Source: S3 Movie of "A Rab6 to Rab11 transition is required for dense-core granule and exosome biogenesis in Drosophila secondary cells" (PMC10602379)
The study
The authors use secondary cells of the Drosophila male accessory gland, which have unusually large secretory compartments (about 5 µm across), to study how dense-core granules (condensed stores of protein) and intraluminal vesicles (released as exosomes) are made, and what Rab GTPases do in this.

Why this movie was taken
It follows secretory compartments over hours in one living secondary cell, in a gland dissected from an adult male and imaged ex vivo in PBS. There is no knockdown or drug. Both Rabs are tagged at their own gene loci: CFP-Rab6 (cyan; Rab6 is usually linked to the trans-Golgi) and YFP-Rab11 (yellow; Rab11 is usually linked to recycling endosomes). Grey is DIC, in which dense cores can be seen inside compartments. Single merged panel, wide-field, one focal plane. The printed clock runs from 0 to 476 min over 35 frames, about 14 min apart. Scale bar is probably 10 µm, as in the related figure.

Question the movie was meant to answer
How do the Rab labels, size and contents of individual secretory compartments behave over time, and are these features related?

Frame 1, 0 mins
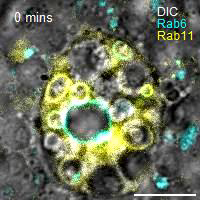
A secondary cell is storing seminal-fluid cargo in outsized compartments, where proteins condense into dense cores and the limiting membrane can bud inward to form intraluminal vesicles, later released as exosomes when a compartment fuses with the apical membrane. Rab GTPases on the cytosolic face of each membrane recruit trafficking machinery, so the Rab a compartment carries reports its identity. Rab6 usually marks trans-Golgi-derived membrane and Rab11 recycling endosomes; the movie tests whether these identities are fixed or exchanged, and whether a change accompanies core formation.

At the start, the cell holds compartments of distinct identities side by side. The largest labelled one, about 7 µm across near the cell centre, carries a strong Rab6 coat; its lumen looks smooth, with no distinct core in this plane. Rab11 bounds several smaller compartments around it, and some of these contain compact material, most clearly the one with a rounded core to its lower right. Rab11 also fills the cytoplasm between them, probably as small vesicles or a cytosolic pool, so overlap at the Rab6 rim cannot yet be read as shared identity. The large, textured bodies at the opposite end, with little Rab label, may be late endosomes or lysosomes. The smooth, unlabelled pair pressed together at the lower edge are more likely the cell's two nuclei, since secondary cells are binucleate (PMC10328346). The surrounding main cells show Rab6 patches, probably Golgi.

A single time point cannot order these states: the coreless Rab6 compartment could be a precursor of the Rab11 ones or a separate class.

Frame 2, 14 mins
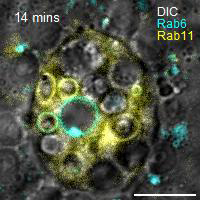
The compartments keep their identities over these 14 minutes, so any exchange of Rabs on a single membrane must be slower than this or has not begun. The large central compartment still carries Rab6 and still lacks a core. It now looks rounder and slightly smaller in section, about 6 µm, which could be relaxation after neighbours pressed on it or a shift in the focal plane; a loss of volume is not shown. Its brightest Rab6 patch is still on its lower side but more compact, probably a membrane domain or an attached trans-Golgi element that could deliver or retrieve membrane.

The small compartment to its left now shows a clear rim with both Rab6 and Rab11 around compact contents. Listing it as a Rab11 compartment was too simple: shared identity is possible, and it already looked mixed at the start. The cored Rab11 compartments persist. Rab11 dims across the whole cell, so bleaching or focus is likelier than Rab11 leaving membranes.

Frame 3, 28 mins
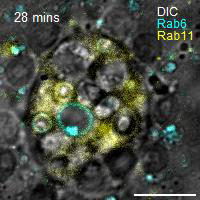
The cell's secretory compartments hold their Rab identities for another interval. The large central compartment still carries a continuous Rab6 coat and shows no core in this plane, so it has gone at least 28 minutes without visible condensation. Its section narrows again, by nearly 1 µm, which could be membrane loss or a drift of the plane away from its widest part. Its concentrated Rab6 domain stays at the same lower edge, which favours a stable attached structure, perhaps trans-Golgi membrane, over a vesicle passing by. Some Rab11 may overlap the rim, but the surrounding Rab11-rich cytoplasm prevents a firm reading.

Three smaller compartments now show sharper cores: the Rab11 one just above it, the mixed Rab6/Rab11 one to its left, and the lower-right one, whose Rab11 rim is faint. Because all three sharpen together while the elongated Rab11 compartment at the left edge loses its outline, a focal shift is likelier than synchronous condensation. The mixed compartment does show that a compartment carrying some Rab6 can hold a core, so Rab6 alone does not mark a coreless state.

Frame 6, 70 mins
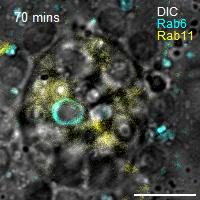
The large Rab6 compartment keeps its identity but redistributes Rab6 around its membrane. The concentrated domain on its lower side is gone within 14 minutes of the last note. Rab6 then strengthens along the left side, and by 70 minutes the whole rim is bright, thickest there. The domain was therefore less stable than I suggested. It may have merged into the membrane, detached or left the focal plane; the delay before the rim brightens argues against simple rapid spreading.

The compartment's section shrinks from about 6 to 5 µm across. Membrane retrieval is possible, but a plane nearer its cap would also narrow and thicken the ring. Its lumen still holds no core, though faint Rab6 signal now lies just inside the right rim, possibly inward-budded membrane; one frame cannot establish that.

The mixed Rab6/Rab11 compartment fades along with its DIC outline, so focal drift is likelier than Rab loss. The Rab11-associated core above persists, although its rim is now indistinct.

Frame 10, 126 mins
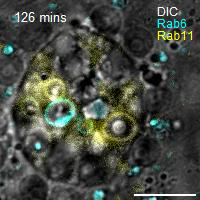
The Rab6 compartment has probably begun condensing its cargo. Its smooth lumen becomes textured by 84 minutes, and by 126 minutes it holds irregular material near the centre, not yet a rounded core. Neighbouring cores also sharpen at 84 minutes, so focus contributes. However, this lumen was smooth at 28 minutes when those cores were sharp, and its contents now persist through every frame. In other secondary cells, small mini-cores form first and fuse into one core within about 30 minutes (PMC12361456); the separate grains here could be such mini-cores, though they last longer.

In the same interval Rab6 gathers into a thick crescent that shifts from the right side to the lower edge while the rest of the rim thins. The crescent projects into the lumen, beside the contents, so it may include Rab6-bearing intraluminal vesicles; an obliquely viewed membrane fold could look similar. The upper rim also overlaps Rab11, perhaps early recruitment, though a Rab11 compartment touches it there.

The Rab11 rim of the lower-right cored compartment roughly doubles in brightness between 84 and 126 minutes while its core stays sharp and its width constant. Focus alone explains this poorly, so the compartment may be gaining Rab11. A small structure beside the Rab6 compartment gains faint Rab6 and Rab11 after 98 minutes, possibly a new mixed compartment.

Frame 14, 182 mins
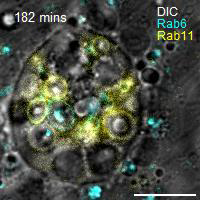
The large secretory compartment is losing Rab6 from its limiting membrane while keeping a bright Rab6 mass inside. The crescent stays against the lower rim until 140 minutes, lies in the lumen from 154, and by 182 is an elongated mass surrounded by a faint, patchy rim. Bleaching or focus alone fits poorly, since the inner Rab6 stays bright and neighbouring Rab11 rims are sharp. Inward budding, trapping Rab6 with cytosol in intraluminal vesicles, probably explains the mass; a deep invagination remains possible. Extraction of Rab6 by GDI could also strip the rim. Rab11 gain is not yet clear.

No rounded core is visible here, so condensation is less certain than I suggested. The left compartment now has a mainly Rab11 rim around a distinct core; if it is the earlier mixed one, Rab11 has come to dominate there. The small mixed compartment formed a clear Rab6/Rab11 ring at 154 minutes, then lost definition. A weakly labelled compartment below holds a mobile Rab6 spot, so Rab6 inside need not match the rim.

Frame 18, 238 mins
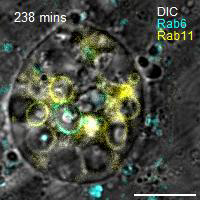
The former Rab6 compartment has now condensed a core, on a membrane that carries both Rabs. By 196 minutes its rim is continuous again, with Rab6 and Rab11 overlapping around most of it, while the internal Rab6 mass breaks up. A compact core emerges over the next 14 to 28 minutes and is rounded by 238. Neighbouring cores stay visible throughout, so focus alone is unlikely to explain it. I read the rim's earlier fading as Rab6 loss, but its return shows that Rab6 was not lost for good: Rab11 probably joins before Rab6 leaves. Rab6 remains against the core, consistent with intraluminal vesicles clustering there. Timing links Rab11 arrival to condensation but does not show cause.

The lower-right cored compartment narrows from about 5 to 3 µm across as a Rab11 compartment appears above it from 210 minutes; crowding or a focal shift could explain this. In the lower-left compartment, the Rab6 spot persists inside a faint Rab11 rim, possibly Rab6 retained from an earlier stage.

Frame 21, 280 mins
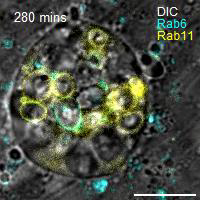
The newly cored compartment is holding a mixed identity rather than switching quickly from one Rab to the other. Its core persists through all 42 minutes, confirming that condensation was not a passing focal effect. Both Rabs still share the rim, now for over 80 minutes, with Rab6 prominent and no clear further shift toward Rab11. The core can therefore form and remain while Rab6 is still on the membrane, so loss of Rab6 is not required for condensation. Rab6 signal also stays against the core's edge, probably on intraluminal vesicles. The compartment becomes more oval, perhaps squeezed by neighbours.

The lower-right compartment loses its sharp Rab11 rim at 252 and 266 minutes, then returns with its core by 280, so its earlier narrowing was probably at least partly focal. The same caution applies to the Rab11 rims sharpening around compartments at the top and upper left, and to the lower-left compartment, whose Rab6 spot disappears together with its outline.

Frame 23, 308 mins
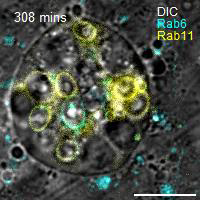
The cored Rab6/Rab11 compartment is still holding its mixed identity, now more than 110 minutes after the two labels came to overlap around its rim. Its core looks brighter and more compact at 308 minutes, so condensation may be continuing, though focus also affects DIC contrast. Rab6 stays strongest on the lower membrane, and a Rab6-bearing cluster in the upper lumen at 294 lies against the core by 308. This fits intraluminal vesicles settling on the core, although an infolded membrane could look similar.

Around it, the Rab11 compartments shift by up to about 3 µm within the crowded cytoplasm. The bright Rab11 mass at the right edge resolves into a small ring beside a larger, strongly Rab11-coated compartment, so it was probably a small compartment seen near its cap. Below the mixed compartment, a Rab11 haze sharpens into a ring already holding a core, which suggests a mature compartment entering the focal plane rather than one newly formed.

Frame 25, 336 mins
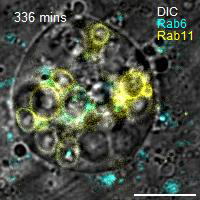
The mixed-identity compartment still carries Rab6 and Rab11, with no clean switch toward Rab11 about 140 minutes after they came to overlap. Its core loses its compact brightness and looks granular by 336 minutes. Because its rim blurs too, a changed focal plane is likelier than core dispersal, so the brightening at 308 was weak evidence for continued condensation. A Rab6 patch appears at its outer right edge by 322 minutes and stands apart by 336; this could be membrane being retrieved or a neighbouring Golgi element.

The Rab11 compartment just below gives the clearer result: Rab6 appears faintly beside its core at 322 minutes and brightly at 336, while its rim shows little Rab6. This fits Rab6-bearing intraluminal vesicles moving into the plane, a possible record of an earlier Rab6 stage, since cytosolic Rab6 cannot simply bind inside the lumen.

The lower-right cored compartment, still bounded by bright Rab11 at 322 minutes, loses most of that label from its free side by 336 while its core stays bright. This may be Rab11 leaving the membrane, though its rim also faded temporarily around 252 to 266.

Compartments on the left slide past one another, one by about 2 µm toward the cell edge, keeping their Rab11 rims and cores, so movement does not disrupt identity.

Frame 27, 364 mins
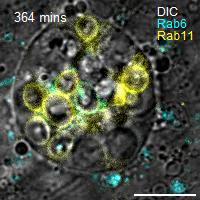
The mixed compartment still holds a condensed core and both Rabs, about 170 minutes after the labels came to overlap. Its contents stay granular at 350 minutes, but a compact, rounded core is clear again by 364, supporting the view that the core left focus rather than dispersed. It moves about 2 µm away as the large Rab11 compartment on its left advances into the space, so the two remain separate, each with its own identity. Rab6 lies along the core's upper left side, probably on intraluminal vesicles, while Rab6 and Rab11 still share the lower rim. The Rab6 patch on its right now abuts that rim and overlaps Rab11, so a contact or tubule on the membrane fits better than detachment.

The lower-right compartment has almost no Rab11 on its free side at 350 minutes, although its core and outline are sharp and its Rab11 neighbour stays bright. Focus alone fits poorly, so a cored compartment has probably lost Rab11 from its membrane.

The compartment below, with the Rab6 spot, shifts by almost 2 µm, yet the spot travels with the core inside a Rab11 rim. This strengthens the case for Rab6 held in the lumen, separate from the Rab on the limiting membrane.

On the left, a small Rab11 compartment apparently slides about 3 µm past its larger neighbour, keeping its Rab11 rim. A smaller Rab11 ring between them disappears after 350 minutes; fusion and leaving the plane cannot be distinguished.

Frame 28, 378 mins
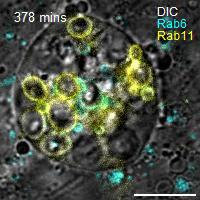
The mixed compartment keeps both Rabs around a core that is now bright and compact, so its stable intermediate state extends past 180 minutes. Rab6 with Rab11 now follows its upper left boundary outside the dark lumen, so the Rab6 I placed on the core's upper left at 364 may have been limiting membrane rather than intraluminal vesicles. In the cored compartment below, near the cell's lower left edge, by contrast, Rab6 still sits on the core inside a Rab11 rim.

The Rab11 membranes at the right edge rearrange faster: the large compartment loses its clean ring and Rab11 concentrates beside it, with small rings now above and below. Tubulation or fission could do this, but crowded compartments moving through the focal plane fit equally well.

A small Rab11 structure is again visible between the left compartments, so the ring lost after 350 minutes may simply have left focus. New Rab6 patches, above the mixed compartment and beside the large left Rab11 compartment, could be Golgi elements or early Rab6 compartments.

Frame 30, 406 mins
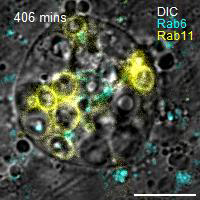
The mixed compartment keeps its condensed core, more than 200 minutes after its two Rabs came to overlap, but its own rim is now thin, patchy and harder to read. Faint Rab6 still outlines it by 406 minutes, with less Rab11 overlap. The strongest Rab6 lies in a band to its lower right, about 3 µm from the core, probably the neighbouring membrane that already abutted its right side and not its rim. A tilted plane could reduce the overlap, so a reversal toward Rab6 is not shown. Just below, a small dark body carries patchy Rab6 from 392.

A compartment at the left edge now has bright Rab6 on its core inside a faintly Rab11-labelled rim, absent at 378 and 392. By its position it is probably the lower-left compartment that held a Rab6 spot until 266, so mobile Rab6-bearing intraluminal vesicles may have come back into the plane.

Right of the mixed compartment, a rounded core about 2.5 µm across comes into view in a membrane with little of either Rab. It may be the former lower-right compartment, whose Rab11 had gone by 350, so a core can outlast strong Rab11 on its membrane.

One Rab6 patch near the top resolves as a small ring at 392, favouring a compartment over Golgi. The right-edge Rab11 rings give way to one larger ring; fusion is possible, focal movement equally so.

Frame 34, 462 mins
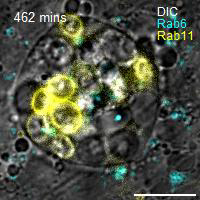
The long-lived mixed compartment may finally be losing its shared identity, but the evidence is weak. Rab6 stays along its upper rim until 434 minutes and fades by 462, leaving mainly hazy Rab11. Its core blurs over the same interval, so drift toward the compartment's cap could explain both changes.

Just below it, where the small dark body and the Rab6 band lay, Rab6 forms a bright, partial ring around a small dark lumen at 448 minutes. By 462 it is reduced to short patches around a wider dark area. This may be a Rab6 compartment taking shape or one entering the plane.

A larger, weakly labelled compartment nearby shows a compact Rab6 spot only at 462, probably clustered intraluminal vesicles. The bright contents it held until 448 are no longer visible; dispersal or a change of plane could explain that. On the left, the core-associated Rab6 persists through 462 despite the faint Rab11 rim, so its appearance at 406 was not a one-frame event. From 420, a small structure carrying both Rabs lies against that compartment, possibly a new mixed compartment or a tubule.

The left Rab11 compartments press together and brighten. A small ring beside them disappears by 434, so fusion remains possible but unproven.

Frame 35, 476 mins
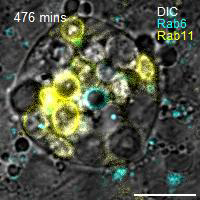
The cell ends the movie with a compartment that resembles the large one at the start: a continuous Rab6 coat around a smooth lumen with no visible core and little Rab11. It is about 4 µm across and lies just below the old mixed compartment, where Rab6 formed a partial ring at 448 minutes and scattered patches at 462. Those patches were probably parts of this coat seen away from its widest plane. This may be a new Rab6-stage compartment, though its origin was not followed continuously.

The old mixed compartment keeps patchy Rab11 and only faint Rab6 at its edge, which modestly supports Rab6 loss, but it is still poorly resolved. In the weakly labelled compartment the Rab6 spot persists, shifted by less than 1 µm, favouring an intraluminal cluster. The left-edge compartment also keeps Rab6 beside its contents, inside a faint Rab11 rim.

The small left Rab11 compartment becomes a filled mass wedged between its neighbours. Compression, focus or the start of fusion could each explain that.

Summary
The secondary cell stores seminal-fluid cargo in large compartments. There, proteins condense into cores and inward budding makes intraluminal vesicles, while Rabs on the limiting membrane reflect its identity. At 0 minutes, a coreless Rab6 compartment about 7 µm across lay among smaller Rab11 compartments, some with cores. Its lumen became textured from 84 minutes. Rab6 gathered into a crescent by 126, then an inner mass by 182, while the rim thinned. By 196 the rim carried Rab6 and Rab11, and a core was rounded by 238. Both Rabs were still present at 280.

The mixed compartment and its large Rab11 neighbour can be seen as separate rings in every frame from 294 to 392. The neighbour moved into the mixed one's place between 350 and 364 as the mixed one moved away, so an exchange of identities between them is unlikely. The mixed state therefore lasted at least three hours, to 378. After about 406 its rim was too faint to call. A different cored compartment, at the lower right, lost most of its Rab11 between 322 and 350 while its core stayed sharp. At 476, a coreless Rab6 compartment of uncertain origin was present.

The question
The movie answers partly. One compartment went from Rab6 without a core, through Rab6/Rab11 overlap, to a cored state (0, 126, 196–280). Rab identity is therefore not fixed: Rab11 is gained around core formation, and Rab6 need not leave first. This fits other secondary-cell work, in which Rab11-mediated input is needed for cores and about half of mature cored compartments still carry Rab6 (PMC12361456). Full replacement of Rab6 was not seen in the followed compartment. Its section fell from about 7 to 5 µm by 70 minutes, before the lumen changed, and stayed near 5 µm while the core formed; focus could contribute. Whole-cell Rab11 signal fell about threefold by 42 minutes and later rose again, so bleaching alone does not explain it and early Rab11 on the rim is hard to judge. Most cored compartments carry Rab11, but a core can outlast it (350, probably 406). One followed compartment gives timing, not cause.

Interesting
1. Rab6 sits inside compartments with Rab11 or weak rims, often on the core (126, 238, 378, 476). Intraluminal vesicles may preserve an earlier Rab identity. I am fairly confident of an internal location, less of vesicles; other work finds Rab6 and Rab11 on such vesicles in these cells (PMC12361456). Fast z-stacks, immuno-EM and collection of secreted exosomes would test this.

2. Rab6 concentrates in one membrane domain before the core rounds up (126–182). Localised inward budding might supply surfaces that help seed condensation. Confidence is low to moderate, since a fold looks similar. A membrane marker with Rab6 in 3D, and ESCRT knockdown during core formation, would test it.

3. A cored compartment loses Rab11 from its rim (322–350) beside neighbours that stay bright. It may be heading for lysosomal acidification, which in other secondary cells ends with the core dispersing (PMC12361456). This is a guess, as the same rim faded and returned once before (252–280). Rab7 or LysoTracker imaging would test it.

4. An angular compartment beside the centre has diffuse CFP-channel signal throughout its lumen (0, 126; possibly 280), without a clear Rab rim. It may be a lysosome holding CFP, which tolerates acid better than YFP, or autofluorescent material. YFP-Rab11 could then be hidden in acidic lumens. The paper's Rab1/Rab6 movie shows a similar diffuse signal in large compartments, but it too carries CFP-channel Rab6, so it cannot separate these. This is a guess; untagged controls, LysoTracker and swapped tags would test it.

